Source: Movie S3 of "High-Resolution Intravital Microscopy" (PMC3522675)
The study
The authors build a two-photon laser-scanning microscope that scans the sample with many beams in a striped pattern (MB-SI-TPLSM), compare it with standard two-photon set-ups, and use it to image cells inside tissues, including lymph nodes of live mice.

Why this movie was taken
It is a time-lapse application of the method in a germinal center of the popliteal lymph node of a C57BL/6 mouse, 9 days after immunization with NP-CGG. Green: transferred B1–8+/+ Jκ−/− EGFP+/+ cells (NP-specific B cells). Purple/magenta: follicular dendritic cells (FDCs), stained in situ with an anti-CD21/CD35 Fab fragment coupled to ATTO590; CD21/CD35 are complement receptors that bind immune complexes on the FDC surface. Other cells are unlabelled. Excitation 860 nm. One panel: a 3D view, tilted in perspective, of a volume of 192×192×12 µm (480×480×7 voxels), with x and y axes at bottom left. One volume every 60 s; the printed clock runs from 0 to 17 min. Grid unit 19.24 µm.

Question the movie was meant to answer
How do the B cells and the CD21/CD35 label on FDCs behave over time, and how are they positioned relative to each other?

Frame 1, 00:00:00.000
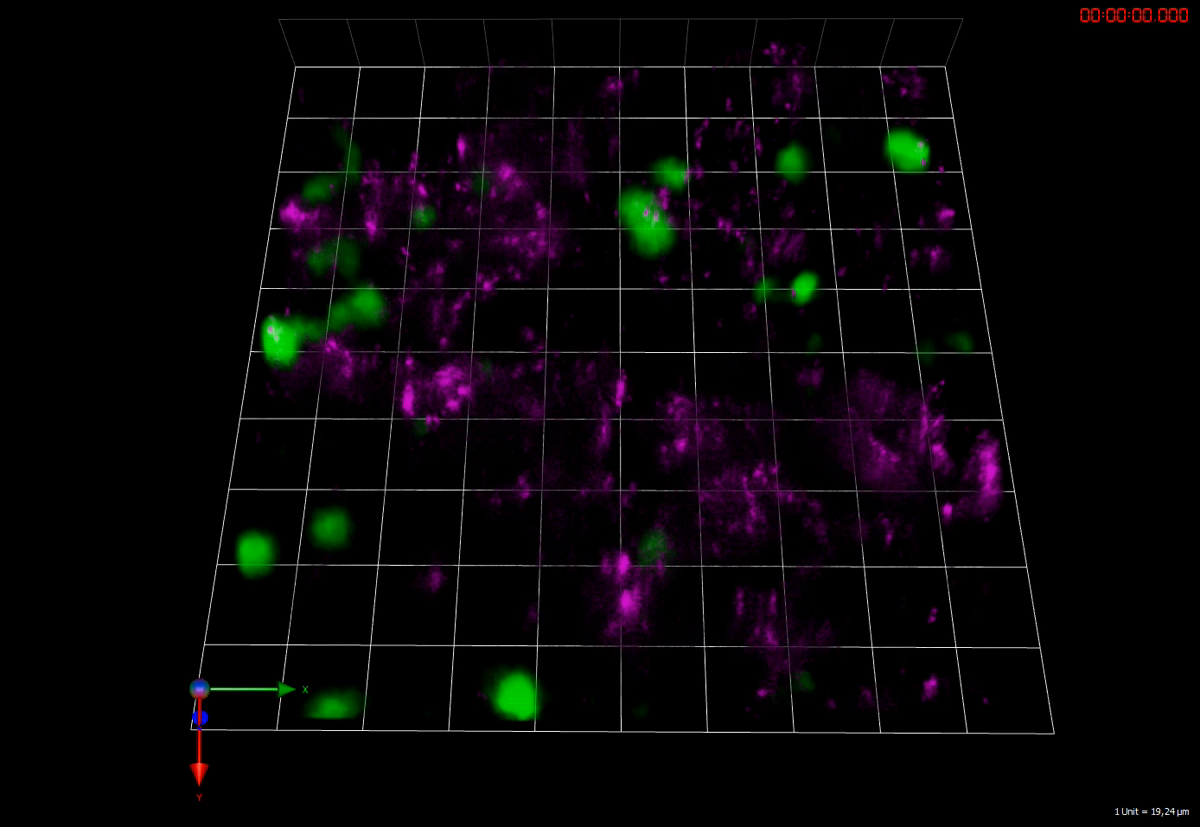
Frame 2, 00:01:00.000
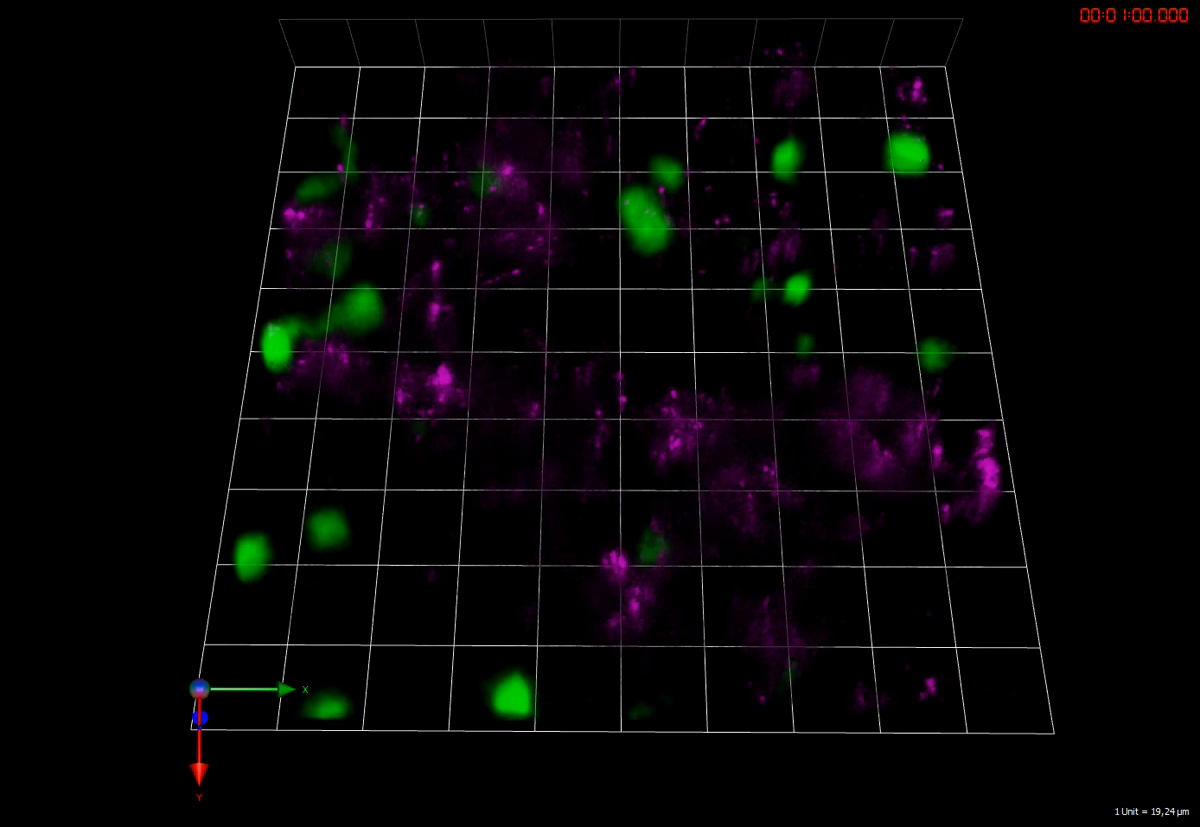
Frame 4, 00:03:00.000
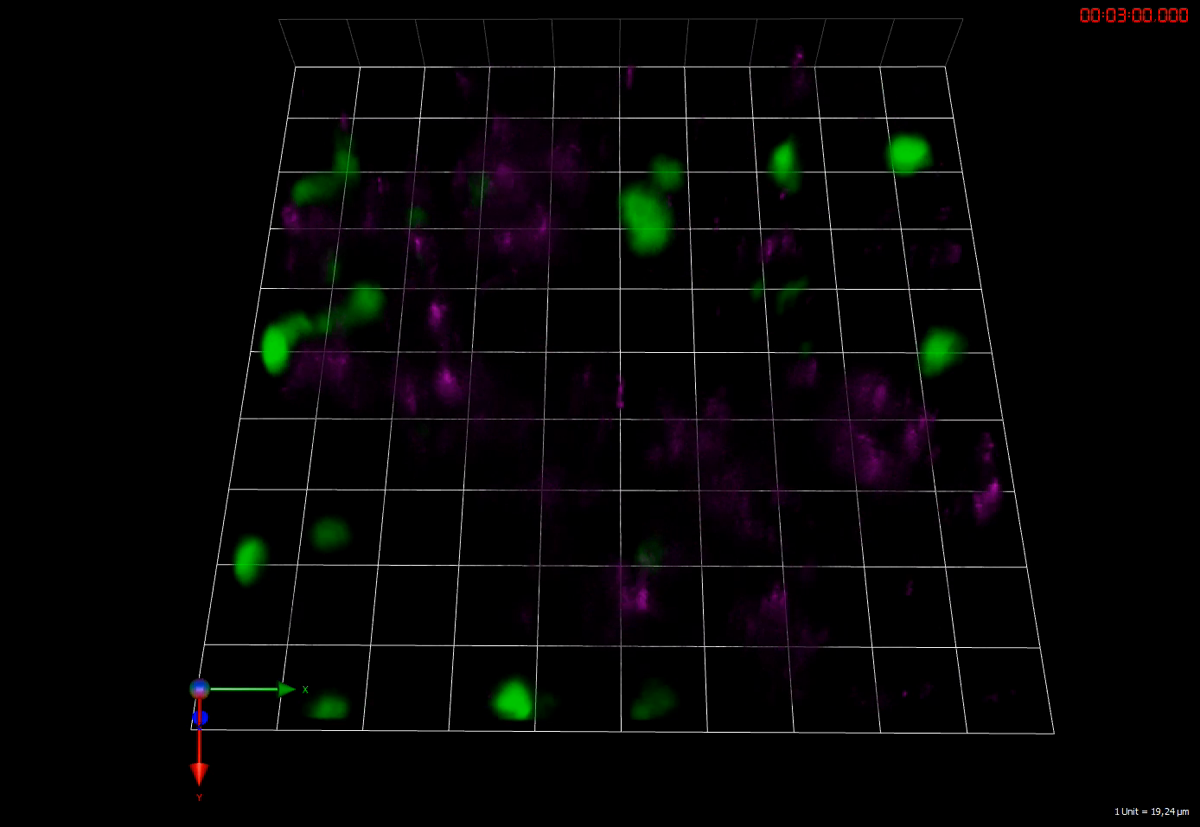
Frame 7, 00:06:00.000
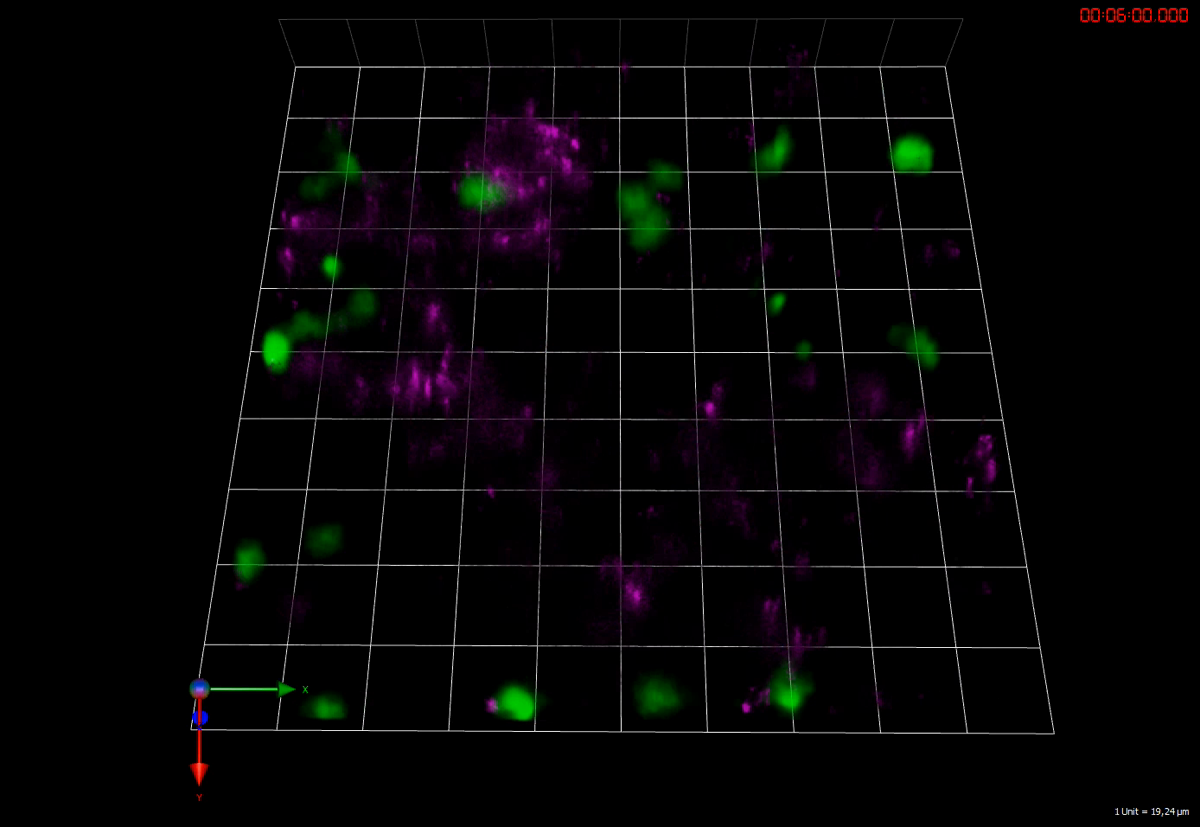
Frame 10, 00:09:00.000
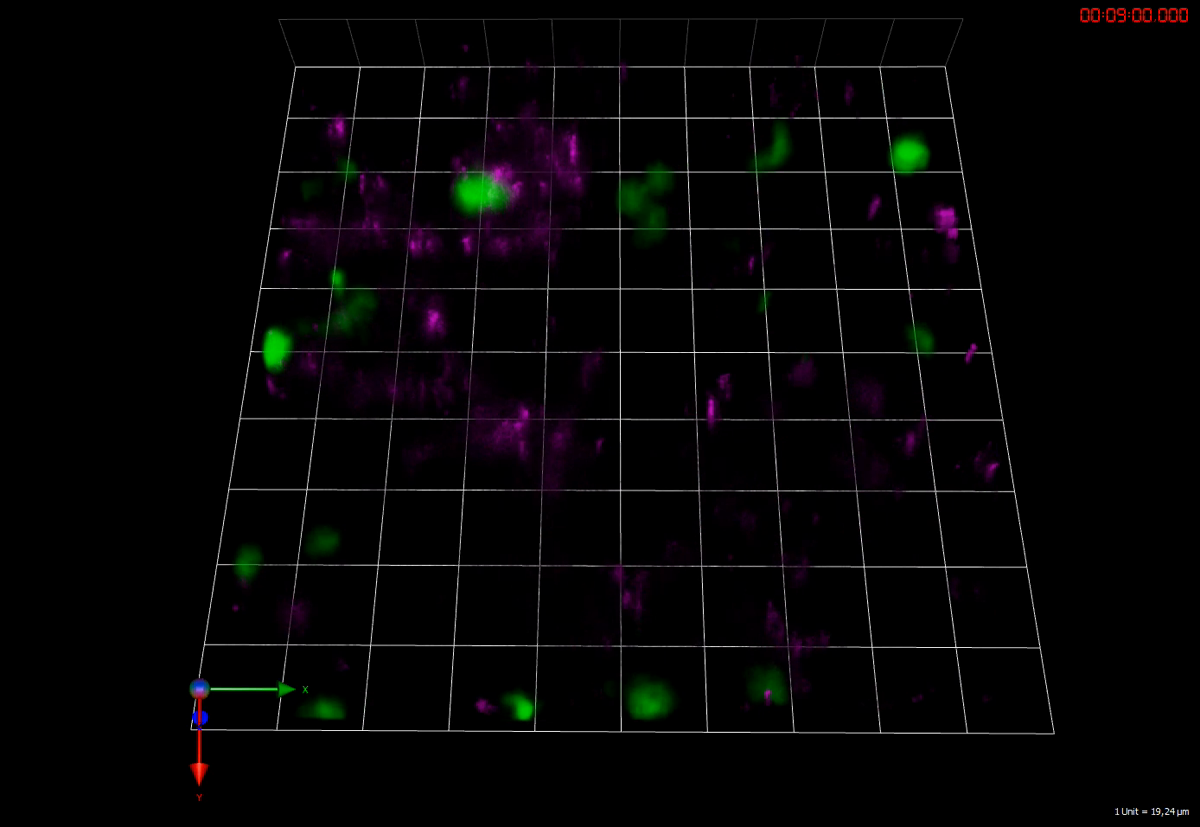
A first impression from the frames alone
A dim B cell seems to condense into a small bright EGFP body that later joins a neighbouring dim body. Seen: a dim, roughly cell-sized EGFP body at 0-1 min shrinks to a sliver by 3 min. At nearly the same place a compact bright dot, clearly smaller than the other B cells, is present from 4 to 9 min. From 10 min it elongates onto the dim body below, and by 13 min only one rounded body remains. My notes read the dot as a protrusion tip but did not follow its history back to a separate dim cell. Shrinkage with brightening, then merging with a neighbour, could be an apoptotic cell or fragment being taken up. Germinal center B cells are known to die often and to be cleared by macrophages, which are unlabelled here. Inference only: the dot could also be a cell tip at the edge of the slab, or a thin process of the lower cell.

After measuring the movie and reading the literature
Tiny bright B-cell spot, cause not settled
In one place in a live mouse germinal center, a dim green B cell fades almost out of a thin imaged slice, a small bright green spot appears there and later overlaps a neighbouring cell; a live cell moving through the slice is likelier than a dying cell being eaten, but the movie cannot decide.

What cannot be tested comes first. Raw slices are not supplied, frames are a minute apart, and there is no death or macrophage label. So neither the depth of the dot, nor its identity with the earlier dim body, nor the cause can be shown.

What is seen, in one event, is mostly as the reader wrote. A dim EGFP body at 0 min fades to a sliver at 3 min. From 4 min a compact dot, about 3-5 um across, sits at the same screen position and is nearly still until 7 min. It then stretches and moves to the dim body below, and by 13 min one body remains.

'Condenses' goes too far. Display green falls from 62.9 to 7.9 thousand by 3 min, then returns to 30.7 thousand by 6 min. Condensing in full view should keep the signal. These are values from a rendered view, so this argues against simple condensation but not against a cell that leaves, shrinks and returns.

Germinal center B cells are motile and the slab is only 12 um deep. Of 15 object regions, 11 end below 20% of their maximum and 4 rise at least 5-fold. A cell near the bottom becomes small while still bright as it is lost. The paper's Fig. S3b shows one B cell going from elongated to compact and bright within minutes, though no dot detaches. I therefore favour live cells moving and changing shape, at about 60%.

Several results go against that. A near-total dip with return occurs strictly in only 2 of 15 regions, and the other may be two different cells. A second object, A, also becomes a steady 3.5-3.9 um dot at 4-8 min. The dot has no visible link to the lower cell at 4-8 min. The summed signal before and after the meeting is nearly equal (63.4 and 62.2 thousand), as a real union would give. My earlier argument that Movie S4 puts the two at different depths failed its control: S4 also hides other dim signals, so a display cut-off is enough.

An apoptotic fragment therefore stays at about 20%. The nearest paper opened, PMC7614509, filmed germinal center B cells fragmenting and macrophages capturing the pieces, about 3.5 um across in its analysis. The dot fits that size, but one unlabelled piece ending on an EGFP+ body is not proof.

The source paper does not mention this event. Both leading readings are known biology; only contact with another B cell would be new, and that is not shown. Raw slices and a caspase or annexin V label would settle it.

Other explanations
1. Apoptotic B cell or fragment, later taken up or touching the neighbour: about 20% (raised from 12%). For: dot 3.0-4.9 um against the 3.54 um fragment diameter in PMC7614509, where fragments move slowly in GCs; 2 of 15 regions (this one and A) reach that size and hold it for 4-5 min; signal sums before and after the meeting match. Against: no death or macrophage label, a single piece, and it ends on an EGFP+ body rather than in an unlabelled phagocyte, although EGFP debris inside a phagocyte could look like a dim EGFP body. Not excluded. 
2. Artefact of rendering, display scaling or sample z-shift alone: about 5%. For: magenta also falls from 4812 to 2406 thousand by 3 min and A dims at the same step. Against: only 3 of 15 regions change more than 1.6-fold at 3-4 min (1-7 at other steps), and the upper-right cell holds at 215, 183, 180 at 2-4 min. A smaller z-shift that adds to other causes is not excluded. 
3. None of these can be chosen, including two unrelated objects at one place: about 15%.

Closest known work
PMC7614509 (opened, passages) is the nearest: intravital GC imaging of B cells fragmenting near tingible body macrophages, fragments moving and being captured. Same: small B-cell-derived bodies of similar size, if the dot is one. Differs: labelled macrophages, many fragments, TUNEL in fixed tissue. Left as new: only a possible contact of a fragment with another EGFP+ B cell, which is not shown here. 
PMC3522675 (source, opened): Fig. S3b, one B cell changing from elongated to compact; no detached dot. 
PMC5165234 (opened, passages): modelling; says apoptotic centrocytes stay visible for some time before phagocytosis. 
PMC6414452 and PMC2276033 (search results only, not opened): GC B-cell motility, and tingible body macrophages near FDCs.

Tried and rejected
S4 depth test: rejected. At 10 min the dot reads 124 in S4 and the lower-body region 2, which I first took as different depths. In the control S4 reads near zero for other dim S3 signals too: small cell at 72, 50, 42 gives 2, 3, 2 at 1, 3, 4 min, and the edge of cell D gives 0 from 6 min although S3 reads 106 to 51. A display cut-off would do this. One contrast remains (lobe 87 gives 1 at 5 min, emerging cell 86 gives 85 at 4 min), too little to use. 
First window sums included grid pixels, giving a false peak of 84-105 at 3 min; replaced in a check. Off-grid diameters can read low because grid pixels are removed. 
Signal sum across the meeting (63.4k to 62.2k): favours a union if anything, but display sums and a moving lower cell make it undecided. 
A field-wide jump at 3-4 min as sole cause: 3 of 15 regions changed >1.6-fold, no more than at other steps. 
Dip-and-return as a common behaviour: 7 of 15 loosely, 2 of 15 strictly, so no longer claimed as common. 
The first crop missed the region.

